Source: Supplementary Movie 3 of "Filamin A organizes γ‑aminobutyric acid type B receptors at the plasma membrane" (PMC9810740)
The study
The authors label GABAB receptors, which respond to the brain's main inhibitory neurotransmitter, and use single-molecule microscopy in cell lines and neurons to ask what controls their location, movement and signaling at the cell surface.

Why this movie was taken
It is part of the basic description of receptor movement in living CHO cells, with no drug treatment mentioned. Cells express SNAP-tagged GABAB1 labeled with the dye SNAP-549 (magenta spots), untagged GABAB2, and Lifeact-GFP, which marks actin fibers (green). Expression is kept low so that single receptors can be seen. Imaging is by TIRF, which shows only the part of the cell next to the coverslip. The magenta line is the computed path of one tracked receptor; other magenta spots are not traced in the frames seen. Single panel, scale bar 500 nm. The printed clock runs from 0.00 to 2.99 s; the stated frame interval is 28 ms, which does not match this clock over 300 frames, so real timing is uncertain.

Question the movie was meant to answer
How does an individual receptor move over the membrane, and how does its path relate to the actin fibers?

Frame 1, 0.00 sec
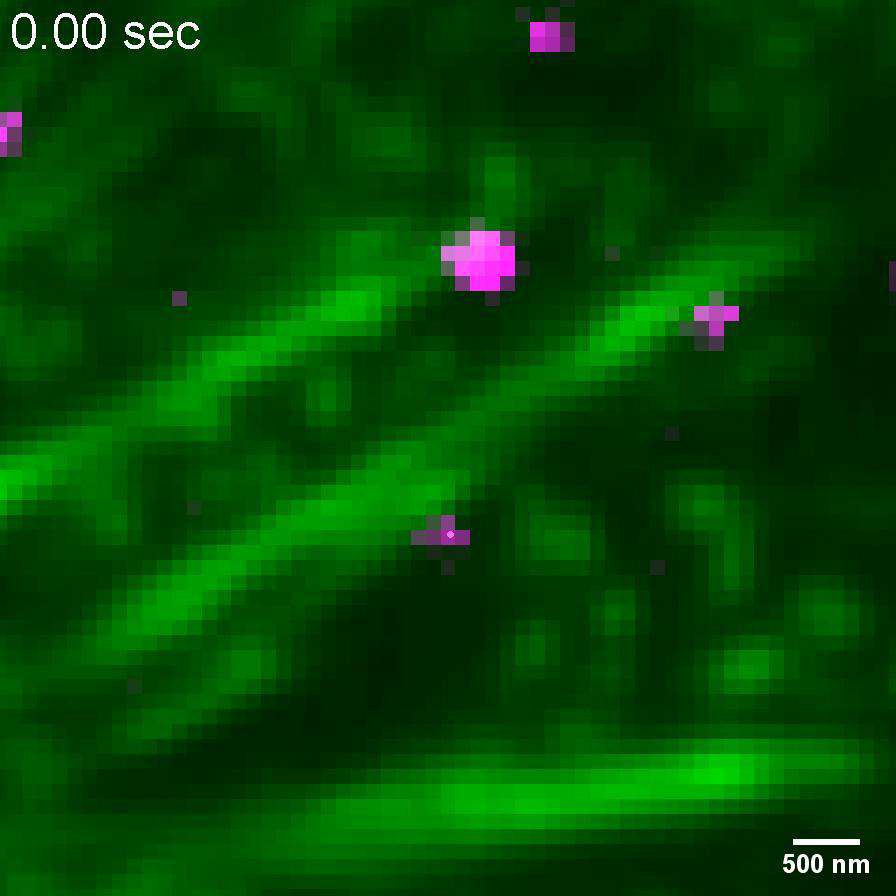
GABAB receptors work as obligate pairs: GABAB1 binds GABA, while GABAB2 masks GABAB1's retention signal so the pair can reach the surface, and couples it to Gi/o proteins. These CHO cells carry both subunits, so each SNAP-549 spot on GABAB1 probably marks a receptor complex in the basal membrane. Lifeact-GFP shows the actin just beneath that membrane. A membrane protein free of restraint should wander by Brownian motion. In other membranes, cortical actin can fence proteins into compartments or hold them through scaffolds, and the movie asks whether this receptor crosses, skirts, follows or lingers at the fibers.

At the start, the cell has several roughly parallel actin bundles, probably stress fibers, with small actin patches between them. The dark gaps need not be free of actin, because the fine cortical mesh is too thin to resolve here. Receptors are sparse enough to follow singly. The tracked receptor sits at the flank of the middle bundle, within a few hundred nanometers of its axis, and has no path yet. Another receptor lies beside the same bundle farther along. A much brighter spot near the end of the neighboring bundle may hold several labeled receptors, such as an oligomer or cluster. One frame cannot tell binding from chance proximity.

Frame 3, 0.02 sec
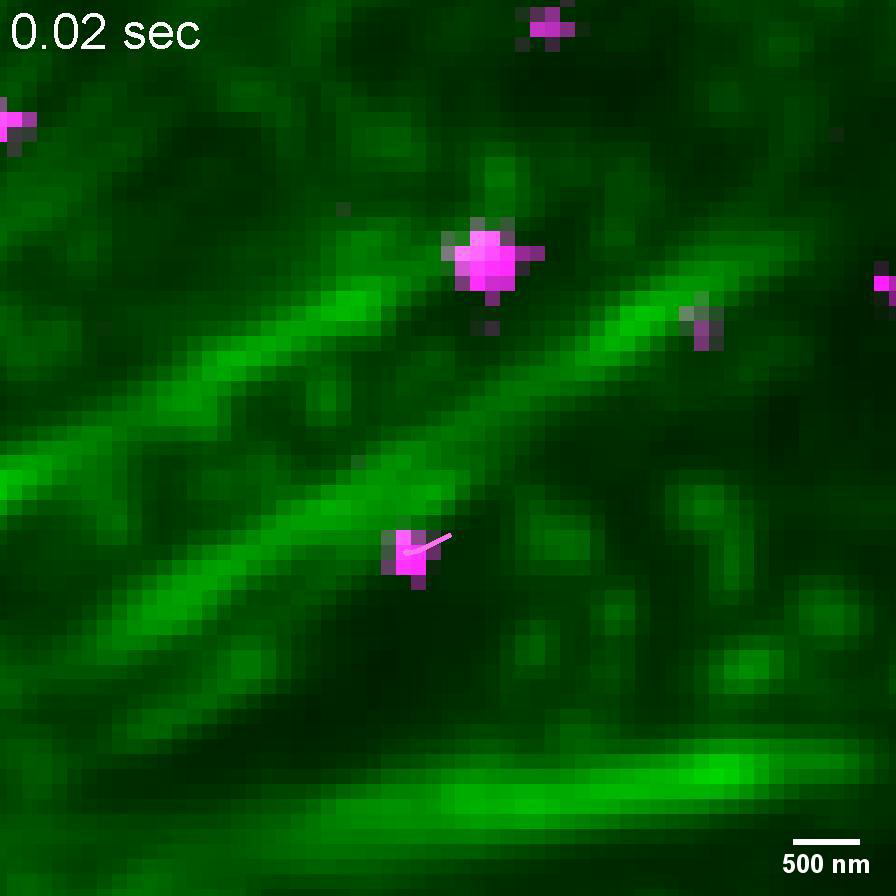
The tracked receptor moves by thermal diffusion in the membrane, probably unanchored for now. Its path shows a first step of roughly 250 nm, then one of about 100 nm. Unequal steps like these are expected when lipid and protein collisions drive motion, and two cannot reveal whether it is confined. If the steps are 28 ms apart, they are compatible with a freely diffusing membrane protein; the printed clock would make it faster still.

The receptor travels along the flank of the middle actin bundle, roughly parallel to it, without crossing. An actin fence could deflect it this way, but chance gives the same result over so short a path.

The bright spot near the neighboring bundle stays nearly in place, which suits a slower cluster or a restrained assembly. The receptor farther along the middle bundle shifts only slightly and dims, within normal single-dye flicker. The Lifeact pattern repeats without the frame-to-frame noise of a live recording, so it is probably one still image, and the movie cannot show whether actin moves along with this displacement.

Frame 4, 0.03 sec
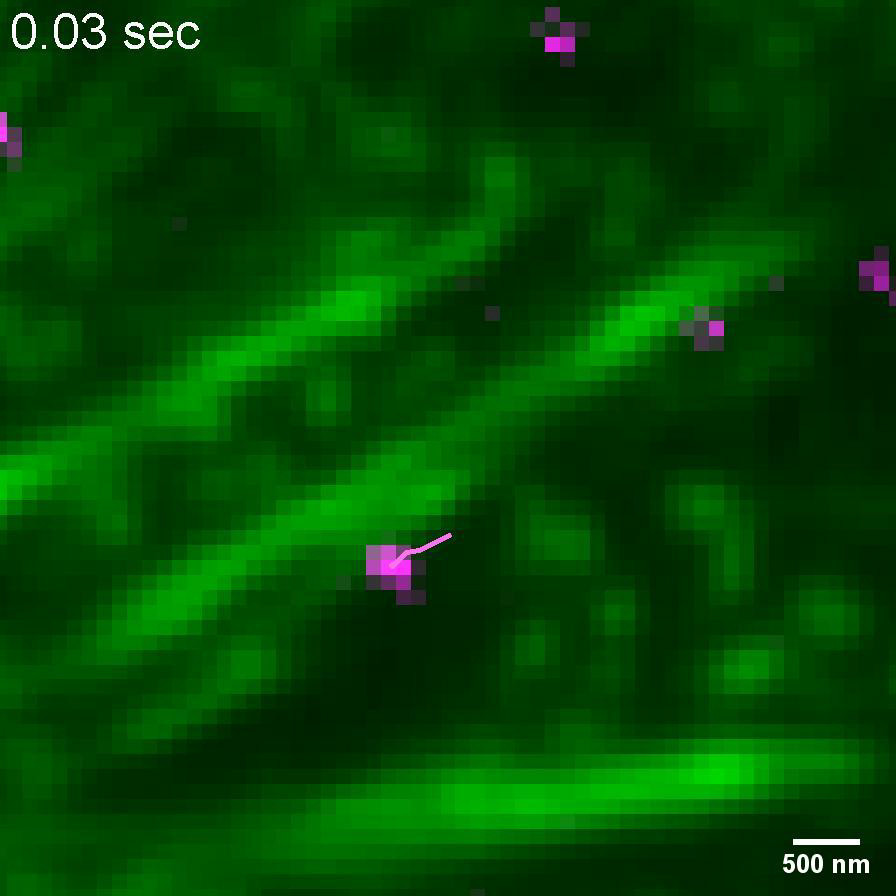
The tracked receptor keeps diffusing beside the middle bundle. Its third step, about 140 nm, angles slightly away from the fiber, so it still has not crossed. Three steps in roughly one direction hint at guidance along the actin edge, but a random walk often produces such a short run, so neither guidance nor directed transport is established.

The bright assembly near the neighboring bundle loses its signal in a single frame, with no comparable spot nearby. Photobleaching or blinking of its dye is the likeliest cause; abrupt departure from the thin TIRF layer is possible, while internalization would normally be slower. The earlier suggestion of several labeled receptors is now weaker, because independent dyes should usually bleach in steps. Its loss also reveals that the neighboring bundle extends farther than it appeared, so this receptor lay against actin. The receptor farther along the middle bundle stays dim and nearly in place.

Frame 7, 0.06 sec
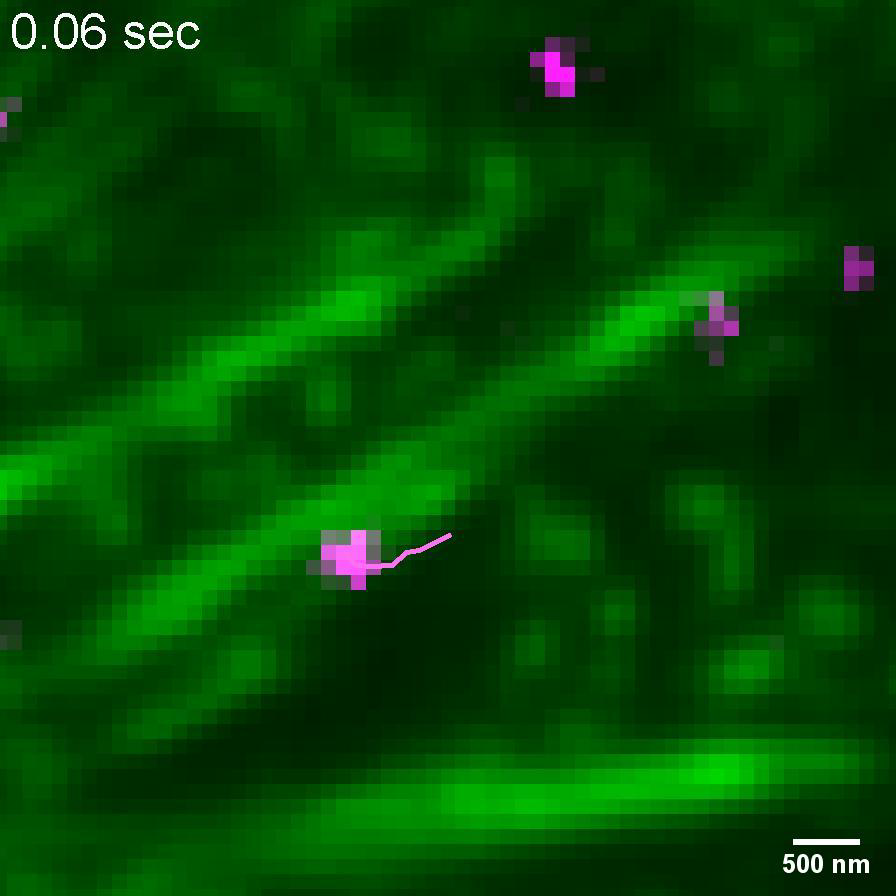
The tracked receptor drifts back toward the middle actin bundle and covers somewhat less ground with each step: about 150 nm, then 110 nm, then 90 nm. Its signal now overlaps the bundle's blurred edge, still short of the axis. Slowing beside actin is what crowding, a fence or brief binding would produce, but three slightly shrinking steps also arise readily by chance. A receptor held there should stay within tens of nanometers over many more frames.

Its neighbors show how varied local mobility is. One receptor in the actin-poor area beyond the two bundles moves about 240 nm, while the one flanking the middle bundle farther along barely shifts. That contrast fits actin-linked restraint, though two molecules cannot establish it.

The lost bright assembly has not returned, which favors bleaching over a very brief blink.

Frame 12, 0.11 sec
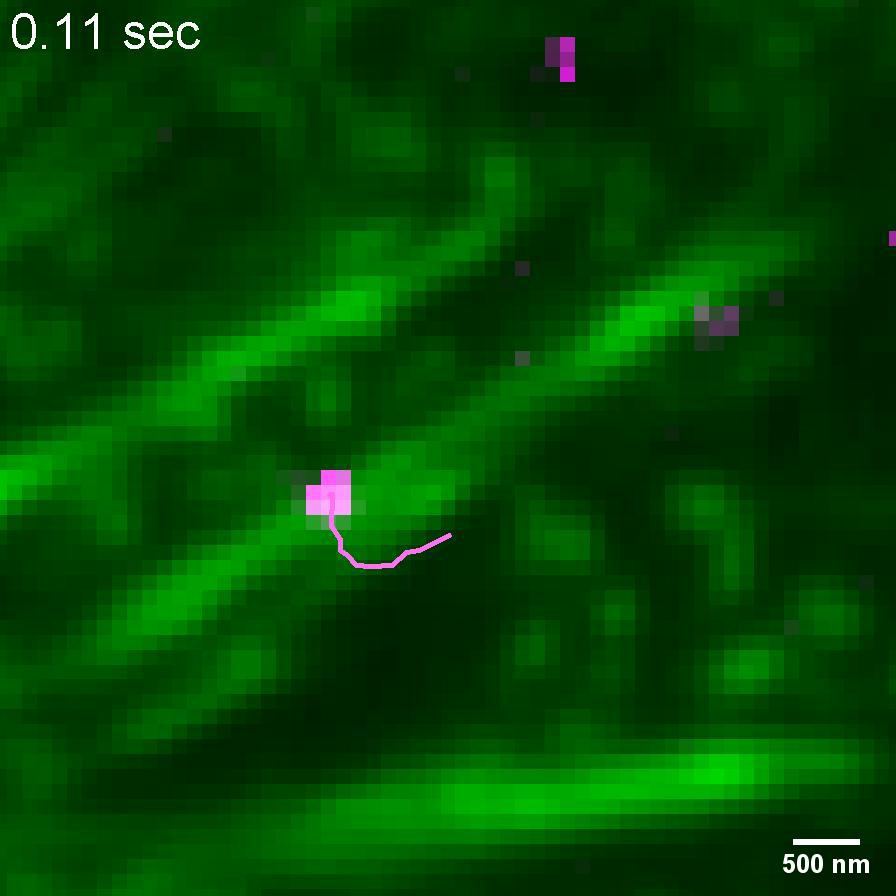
The tracked receptor turns onto the middle actin bundle, so the bundle's edge is not an impassable barrier to it. Its path bends about 90 degrees and runs across the fiber in uneven steps, the largest roughly 230 nm, bringing the receptor onto the axis or slightly past it. It then barely moves over the latest step. The slowing seen earlier was therefore not lasting capture at the edge.

Free diffusion can produce this turn. The receptor may also have passed through a gap in the actin fence, or over a bundle lying slightly deeper than the membrane; TIRF cannot separate these. One short step on the fiber does not show binding.

The receptor farther along the same bundle flickers but stays within about 100 nm, so its restraint now looks more persistent. Another, beyond the bundle's end, moves several hundred nanometers to the edge of the field.

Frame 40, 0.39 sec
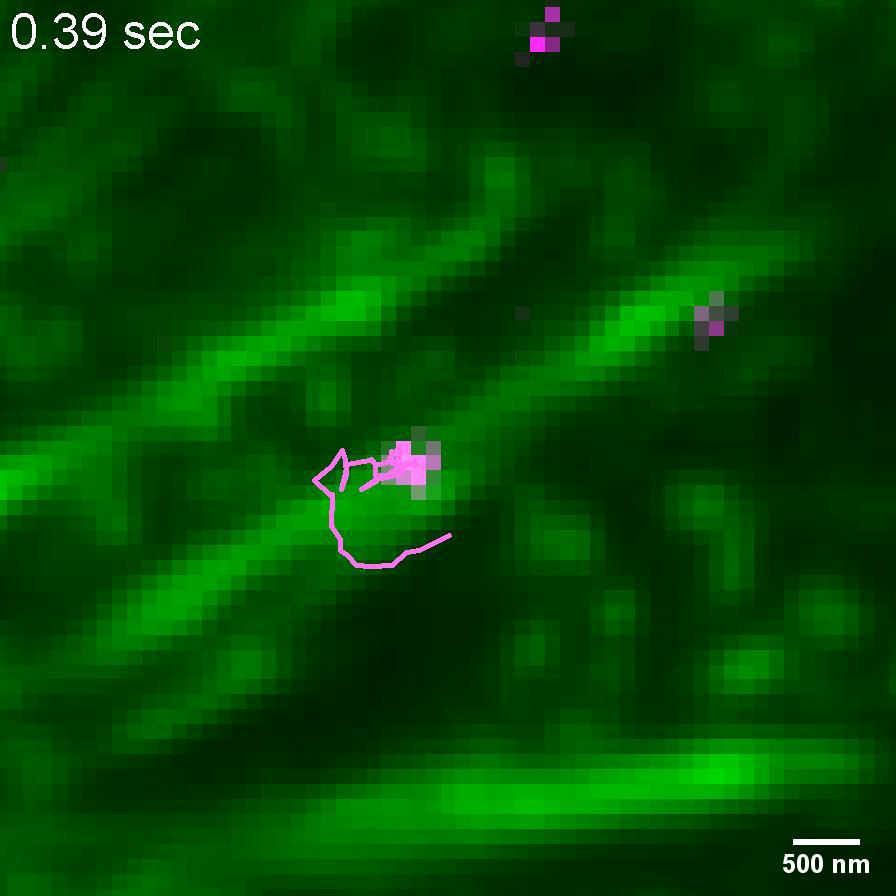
The tracked receptor changes from crossing ground to exploring one small area over the middle actin bundle. It first reaches the bundle's far flank, then doubles back and works along the fiber to its broadened part. In the second half of the interval its path folds over itself within roughly 300–450 nm, and the latest steps form a tight knot.

This revisiting is better evidence of temporary confinement than the earlier slowing. An actin-bounded compartment, crowding or brief, repeated binding to something attached to actin could each cause it. It is not immobilized, though, and a random walk can also revisit its own area.

The receptor farther along the bundle stays within about 100 nm, strengthening the case that it is held. The receptor in the actin-poor area, however, also lingers within a few hundred nanometers. That weakens the earlier contrast between restraint at bundles and freedom away from them; fine cortical mesh, unresolved here, might restrain it.

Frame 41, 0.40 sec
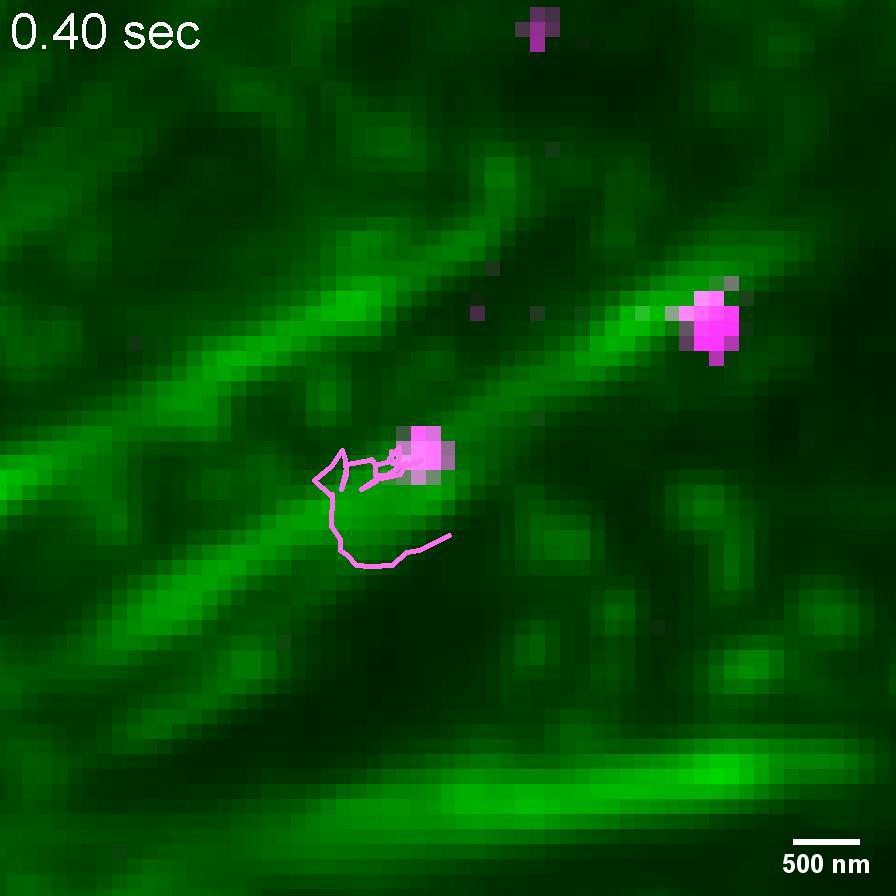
The tracked receptor is still exploring the same small area over the middle actin bundle, and its latest step, roughly 100 nm along the fiber, takes it to the edge of its recent knot. It is therefore not rigidly anchored. A loose compartment, brief binding followed by release, or plain diffusion all allow such a step, and only later frames can show whether it turns back or escapes.

The receptor farther along the bundle brightens sharply but stays within about 50 nm. Its dye, or a second label in the same complex, has probably switched to a bright state; no second receptor is seen approaching, so a newly formed cluster is less likely. The unchanged position supports continued restraint. The receptor in the actin-poor area moves only about 100 nm, so short steps are not unique to bundles.

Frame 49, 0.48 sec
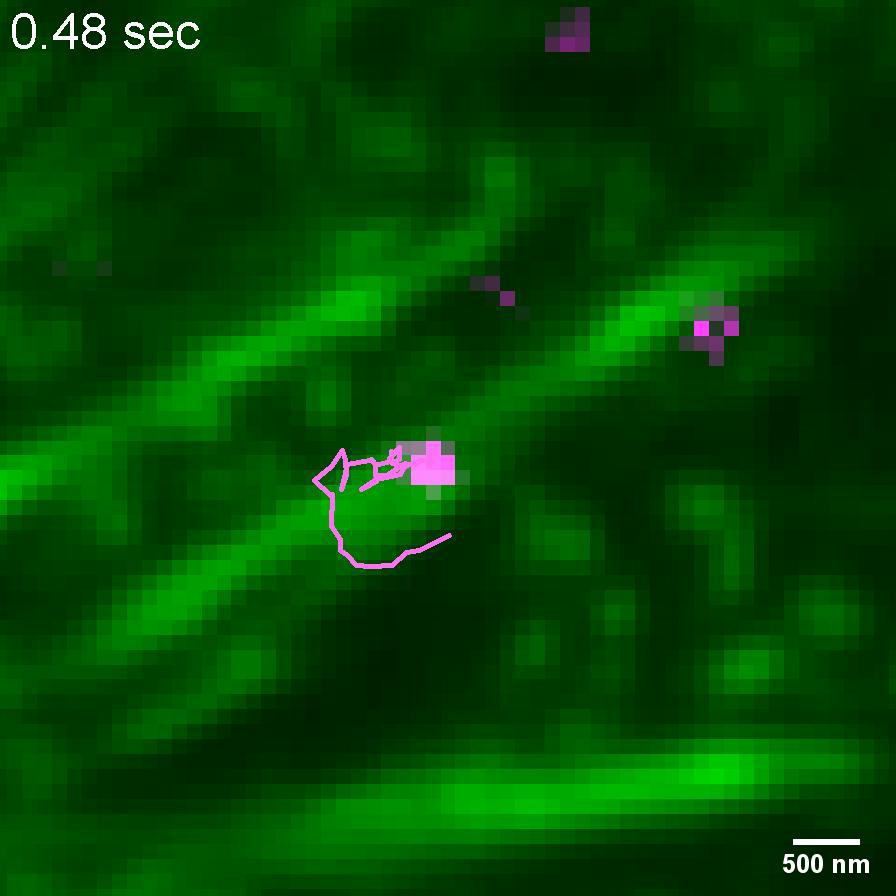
The tracked receptor is now held more tightly, having neither escaped nor turned back after its last step. Over about eight frames it jitters within roughly 100 nm over the broadened part of the middle actin bundle, although early in the movie it could cover more than that in one frame. At that early mobility, chance alone would rarely keep it so local, so temporary confinement is now better supported. A small compartment or brief binding near actin could hold it. The spot lies just beyond the earlier knot, so the receptor may have moved from one holding site to the next.

The receptor in the actin-poor area shifts about 200 nm early, then lingers, so slowing is not unique to visible bundles.

The receptor farther along the bundle drops abruptly back to its dim level without moving. Its brightening was therefore a transient burst of only three frames, from dye blinking or a second label flashing on in the same complex.

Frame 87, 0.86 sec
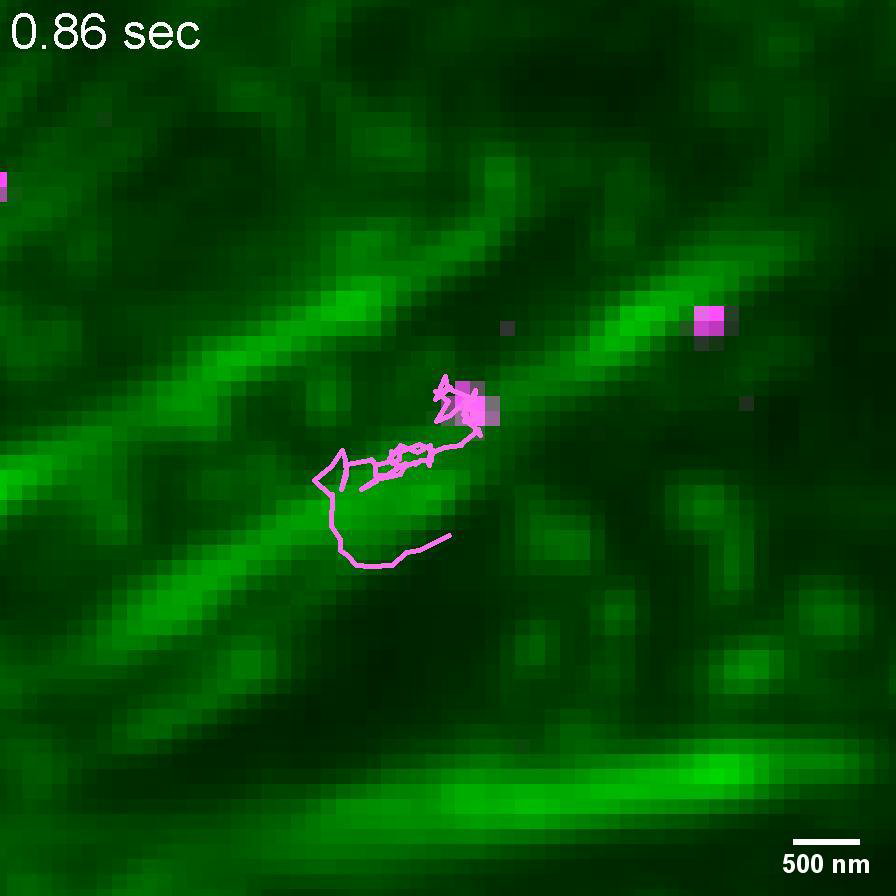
The tracked receptor breaks out of its tight confinement and starts exploring a second, looser zone. It first slips back about 250 nm along the middle bundle within four frames, then reverses and moves roughly 600 nm the other way along the bundle in the next seven. It spends the rest of the interval folding its path within roughly 400 by 500 nm, so whatever held it was reversible.

This linger, release, linger sequence fits hopping between small actin-bounded compartments, or repeated brief binding, though a random walk can also produce clumps. The new zone spans the bundle's flank and reaches into the dim gap beside it, which weakens a simple link between slowing and the visible fiber; finer cortical mesh could be the boundary.

The receptor's signal also drops, possibly from dye flicker or the loss of one of several labels.

The receptor farther along the bundle flickers but remains held. The one in the actin-poor area travels about 750 nm to the field's edge and is then lost, so its earlier lingering was also temporary.

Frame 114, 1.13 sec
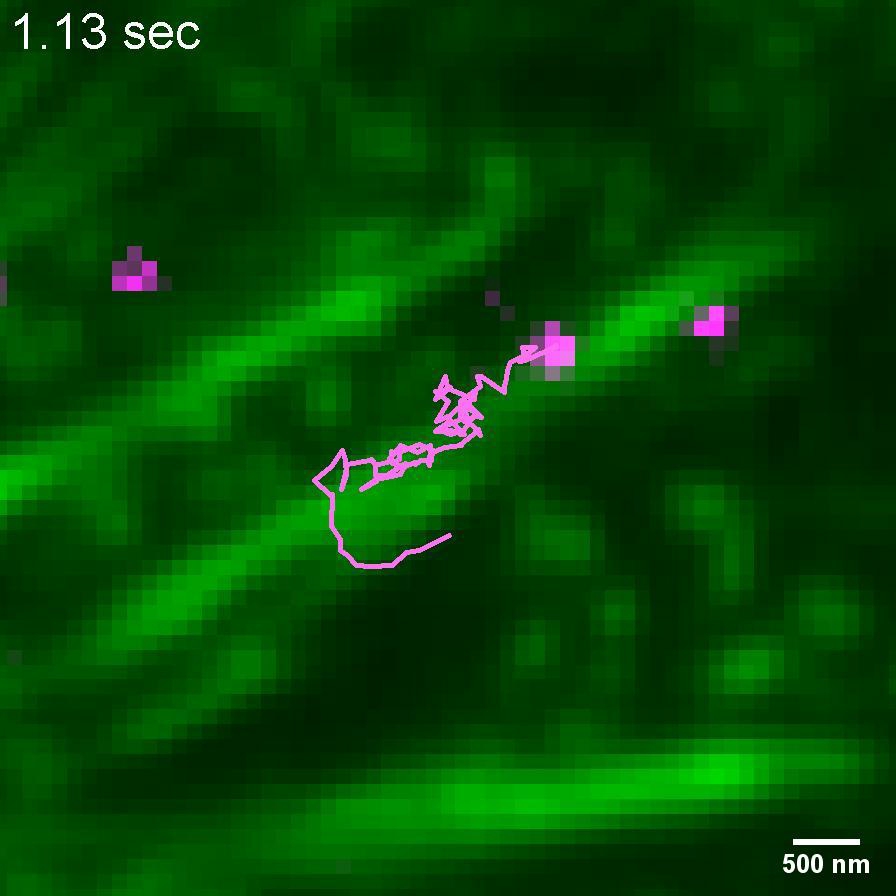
The tracked receptor leaves its second holding zone and moves on along the middle bundle, so this confinement was reversible too. For about the first fifteen frames it keeps refolding its path within roughly 400 nm. It then moves away over about a dozen frames, ending some 650 nm from the exit. Small backtracks and a brief knot interrupt this run, which argues against steady transport along actin.

The net movement parallels the bundle and ends on its flank. Uncrossed barriers alongside the fiber could favor this direction, though one random walk can drift this way. Alternating lingering and release still suits hopping between compartments or repeated weak binding.

The receptor's signal recovers, so its earlier dimming was probably flicker rather than permanent label loss.

The receptor farther along the bundle stays within about 100 nm, still apparently restrained. At the cell area cut by the field's far edge, a receptor flickers, then one appears about 900 nm inside within four frames. That could be fast diffusion or a different receptor.

